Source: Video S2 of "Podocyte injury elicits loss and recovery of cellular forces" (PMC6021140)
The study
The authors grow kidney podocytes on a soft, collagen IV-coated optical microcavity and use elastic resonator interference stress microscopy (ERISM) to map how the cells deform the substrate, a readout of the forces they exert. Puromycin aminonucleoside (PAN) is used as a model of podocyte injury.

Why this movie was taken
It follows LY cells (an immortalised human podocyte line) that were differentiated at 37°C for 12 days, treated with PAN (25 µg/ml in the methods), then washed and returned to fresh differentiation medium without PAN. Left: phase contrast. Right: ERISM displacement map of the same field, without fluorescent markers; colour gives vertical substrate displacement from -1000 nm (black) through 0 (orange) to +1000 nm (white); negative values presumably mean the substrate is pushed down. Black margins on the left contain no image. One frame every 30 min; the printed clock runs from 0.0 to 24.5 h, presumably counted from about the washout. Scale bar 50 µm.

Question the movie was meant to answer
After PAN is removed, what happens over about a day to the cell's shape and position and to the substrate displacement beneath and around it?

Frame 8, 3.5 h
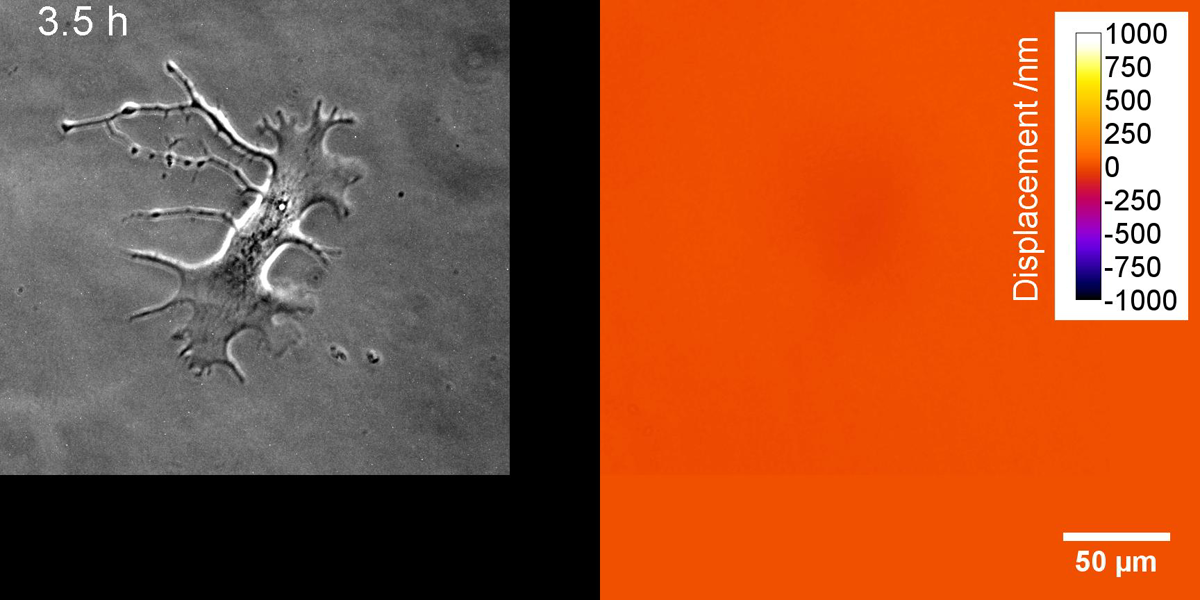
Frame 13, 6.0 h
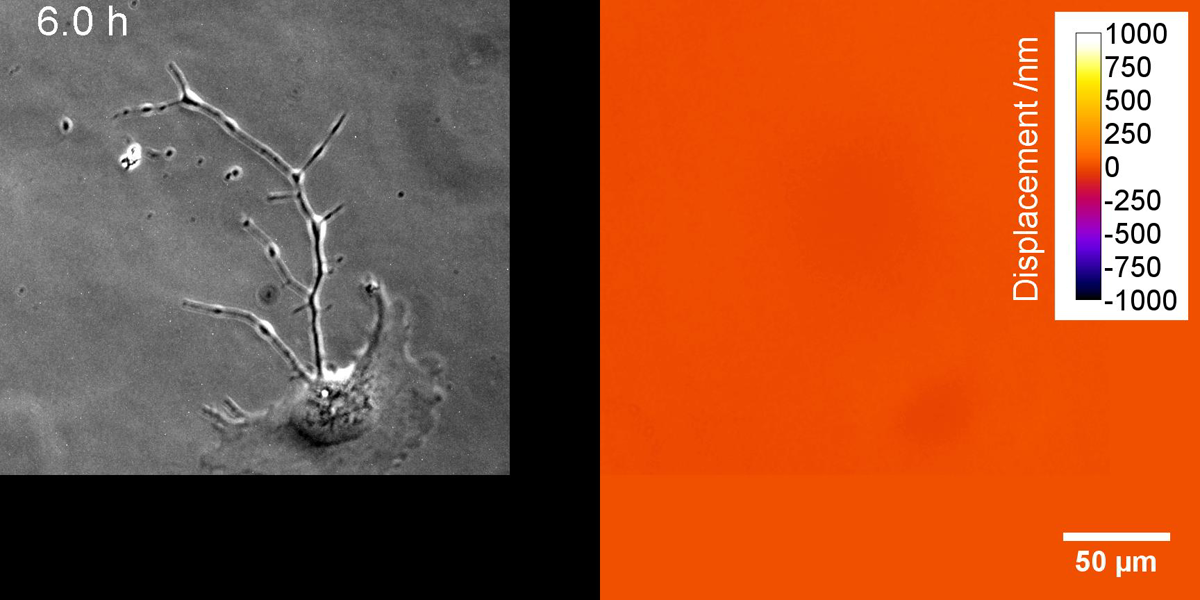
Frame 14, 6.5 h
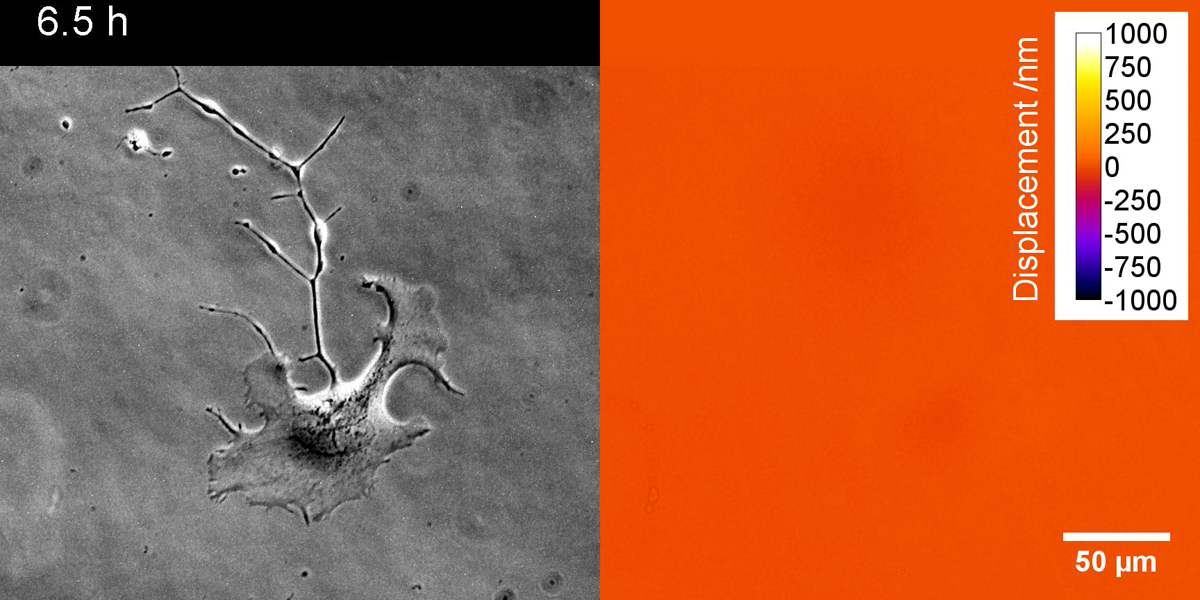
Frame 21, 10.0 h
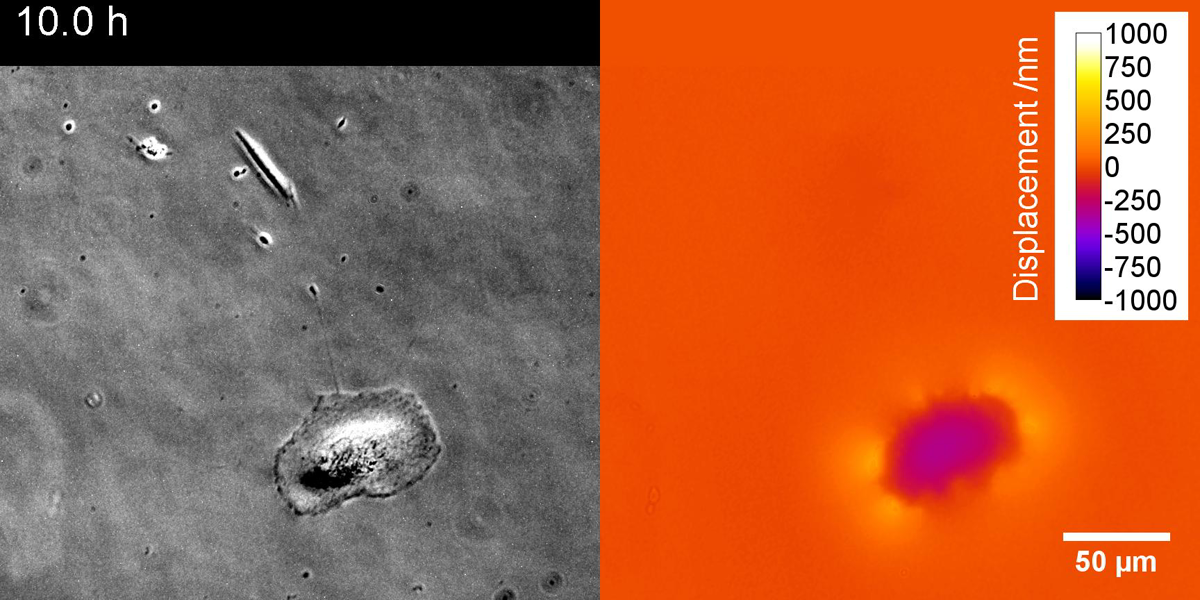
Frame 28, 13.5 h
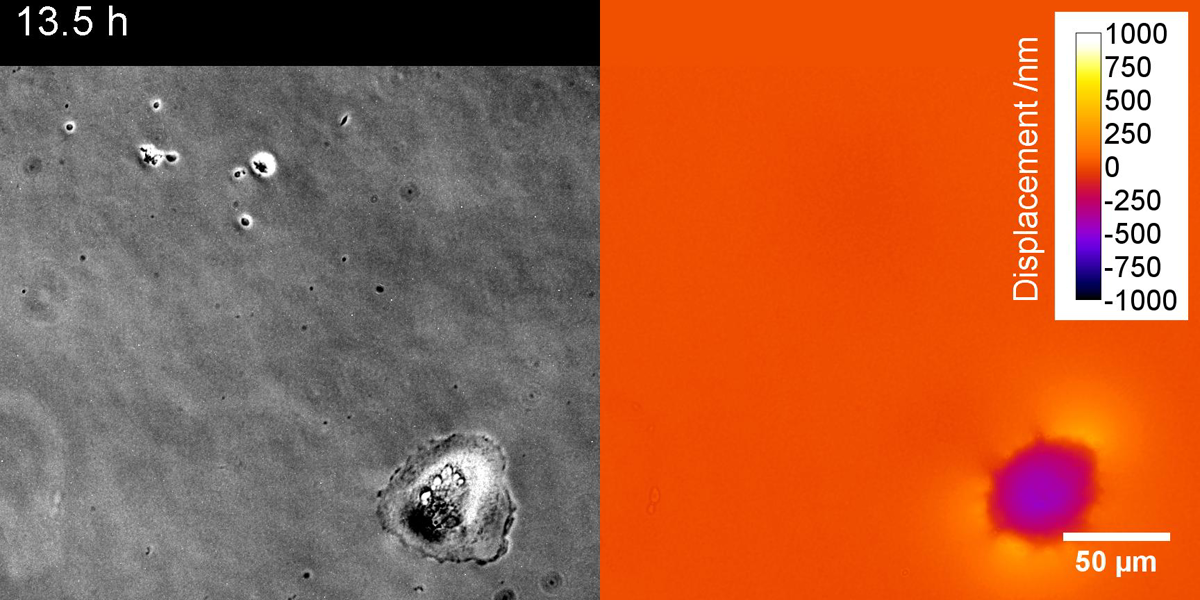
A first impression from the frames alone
A severed tail begins to pull on the substrate about 1–2 h after the cell body does. The frames and notes show the tail detached by 8.5 h. It halves in length between 9.0 and 10.0 h with no clear displacement. At 11.0 h it makes a dent of about 140 nm flanked by two small uplifts, then rounds up by 11.5 h, and the signal is gone by 12.0 h. The body's own force rises at 9–10 h. If the fragment lacks a nucleus (likely, not shown), a near-synchronous switch in two disconnected pieces suggests that contractility returns through a cytoplasmic or medium-borne cue, such as drug clearance, Rho/myosin regulation or calcium, and not through new transcription. Alternatively, the fragment carried an already activated state, or it contracted because it was dying or because its volume became concentrated as it shortened.

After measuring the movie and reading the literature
Broken-off cell tail briefly pulls after drug washout
In one film of a human kidney cell recovering from an injuring drug, a nearly cut-off tail pulled on the surface within about an hour of the cell itself and then rounded up; in one film of mouse cells a single left-behind piece did much the same and pulled for about eight hours, but what sets the timing was not tested.

The tests that would decide the cause (timed cuts, myosin block, nuclear and viability dyes) cannot be run on these films, and some measurements speak against a general rule: most left-behind pieces do not pull clearly.

A human podocyte recovering from PAN leaves a long tail on the collagen. At 11.0 h the displacement map shows a 126 nm dent inside this one tail, with uplifts of 71 and 60 nm beyond its ends, against noise of about 1 nm. That is how a short body pinches the substrate along its own axis. Weak signal is already present at 10.0 h, so the lag behind the body is 0.5-1 h by first signal and 1-1.5 h by strong signal. The tail shortens from 86 to 37 µm between 9 and 10.5 h, rounds up by 11.5 h, and still dents 30 nm at 12.0 h. A thread joins it to the body at 8.5 h, and part of that thread lasts to 10.5 h, so clean severing by 8.5 h is not shown.

Nearby, the debris region is silent, but a small side-branch remnant dips 14-17 nm in two single frames. I had first called it silent.

The mouse washout film has one similar piece. It appears to come from a process that broke up during PAN, is freed from a beaded strand at about 5.3 h and dents about 20 nm by 6.0 h; a neighbouring cell began at 4.3 h. Its signal is its own until about 13-14 h, when another cell overruns it; I withdraw an earlier statement that it pulled to 22 h. A measured bead and two round bodies in the same film show no comparable dent. In the mouse PAN-addition film, measured pieces stay near background.

So, seen: one piece in each of two washout films dents the substrate about an hour after a neighbouring or parent cell starts. Inferred: local contraction, strongest for the human tail. Untested: myosin, a missing nucleus, and the cue. In both films separation and recovery happen together, so release of tether or an inherited active state explain the timing at least as well as drug clearance. Even without a nucleus, translation of existing RNA remains possible.

The paper reports whole-cell recovery only. Fig. 5C crops the tail out; figs S6-S8 do not treat fragments, although S6 shows a small displaced spot under a round body in PAN, a warning that faint dents need no washout. The nearest paper opened, PMC7500557, shows that cells without a nucleus keep cytoskeleton and stiffness. What is left as new is a timed displacement record of two podocyte pieces: interesting, small, and not yet an argument about transcription.

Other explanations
1. Separation or loss of tether triggers contraction, about 35%. For: S4 force starts within about 0-20 min of separation; the S2 tail shortens after thinning to a thread. Against: the delay in S2 looks longer (about 1-1.5 h), but its break time is uncertain; several S4 pieces separate and stay silent.
2. The piece inherited the parent's activated state, about 25%. For: thread at 8.5 h, body signal from about 9.0 h; the S4 strand lasts to about 5.2 h while the cell is already pulling from 4.3 h. Against: most of the S2 body rise follows thinning of the thread. This is hard to separate from a shared cue.
3. Death-related contraction, about 15% in S2. For: it rounds into a bright sphere and never pulls again. Against as a general account: the S4 piece is flat and pulls from 5.5 to about 13 h.
4. Weight or shape of a compacting lump, under 5% for the large S2 dent: the later sphere makes almost none. It could explain very small signals: in fig. S6 a small round body under 25 µg/ml PAN gives a local spot in the filtered map without any washout.
5. Optical or encoding artefact, under 3% at 11.0-11.5 h; not excluded for the 10.0-10.5 h signal or the remnant's dips.
6. The piece contains a nucleus, about 5%; not stained.

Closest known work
Nearest opened: PMC7500557 (passages). Enucleated fibroblasts and fibrosarcoma cells keep actin structure and near-normal stiffness, and it cites work that polarity and 1D/2D migration survive enucleation. Same: a nucleus is not needed for a working cytoskeleton. Differs: stiffness by AFM, no substrate pulling, no injury or washout. What is left as new: a timed record of substrate displacement by two left-behind podocyte pieces after PAN washout.
PMC6021140 (opened, source): same movies, whole-cell recovery only.
Graham 2018 (cited there) on enucleated-cell mechanotransduction is likely closer; not readable here, so a lead only, and it could reduce the novelty.
Abstracts only: PMC7265309 (local RhoA/Lfc contractility retracts protrusions); PMC12341899 (enucleated unicellular organisms move); PMC12159891 (ERISM in podocytes, nephrin clustering); PMC3572151 (RhoA in PAN-injured podocytes).

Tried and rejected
Segmentation in a check picked debris in several frames and was discarded; a check crashed; a check replaced them. A late-frame reference left a broad static shadow, so pre-event frames were used. The fixed S4 window of a check was disturbed by neighbours.
Withdrawn after checking: 'the S4 piece still pulls at 22 h'. A check shows a cell overrunning the piece from about 14-15 h and, later, another round body there, so values after about 13-14 h, including -40 to -48 nm at 15-16 h and -16 nm at 22 h, are not its own. Within the safe period it also weakens, to about -13 nm at 13.2 h. Withdrawn: 'the side-branch remnant is silent'.
The 'LL bead' window in a check was contaminated by the moving cell (-41 nm) and is not used. Body 'max' values in a check are colour-bar pixels and are not used.
S3 maximum of +10.6 nm at 7.8 h in the piece window is unexplained and may come from the neighbour; it is not a dent.

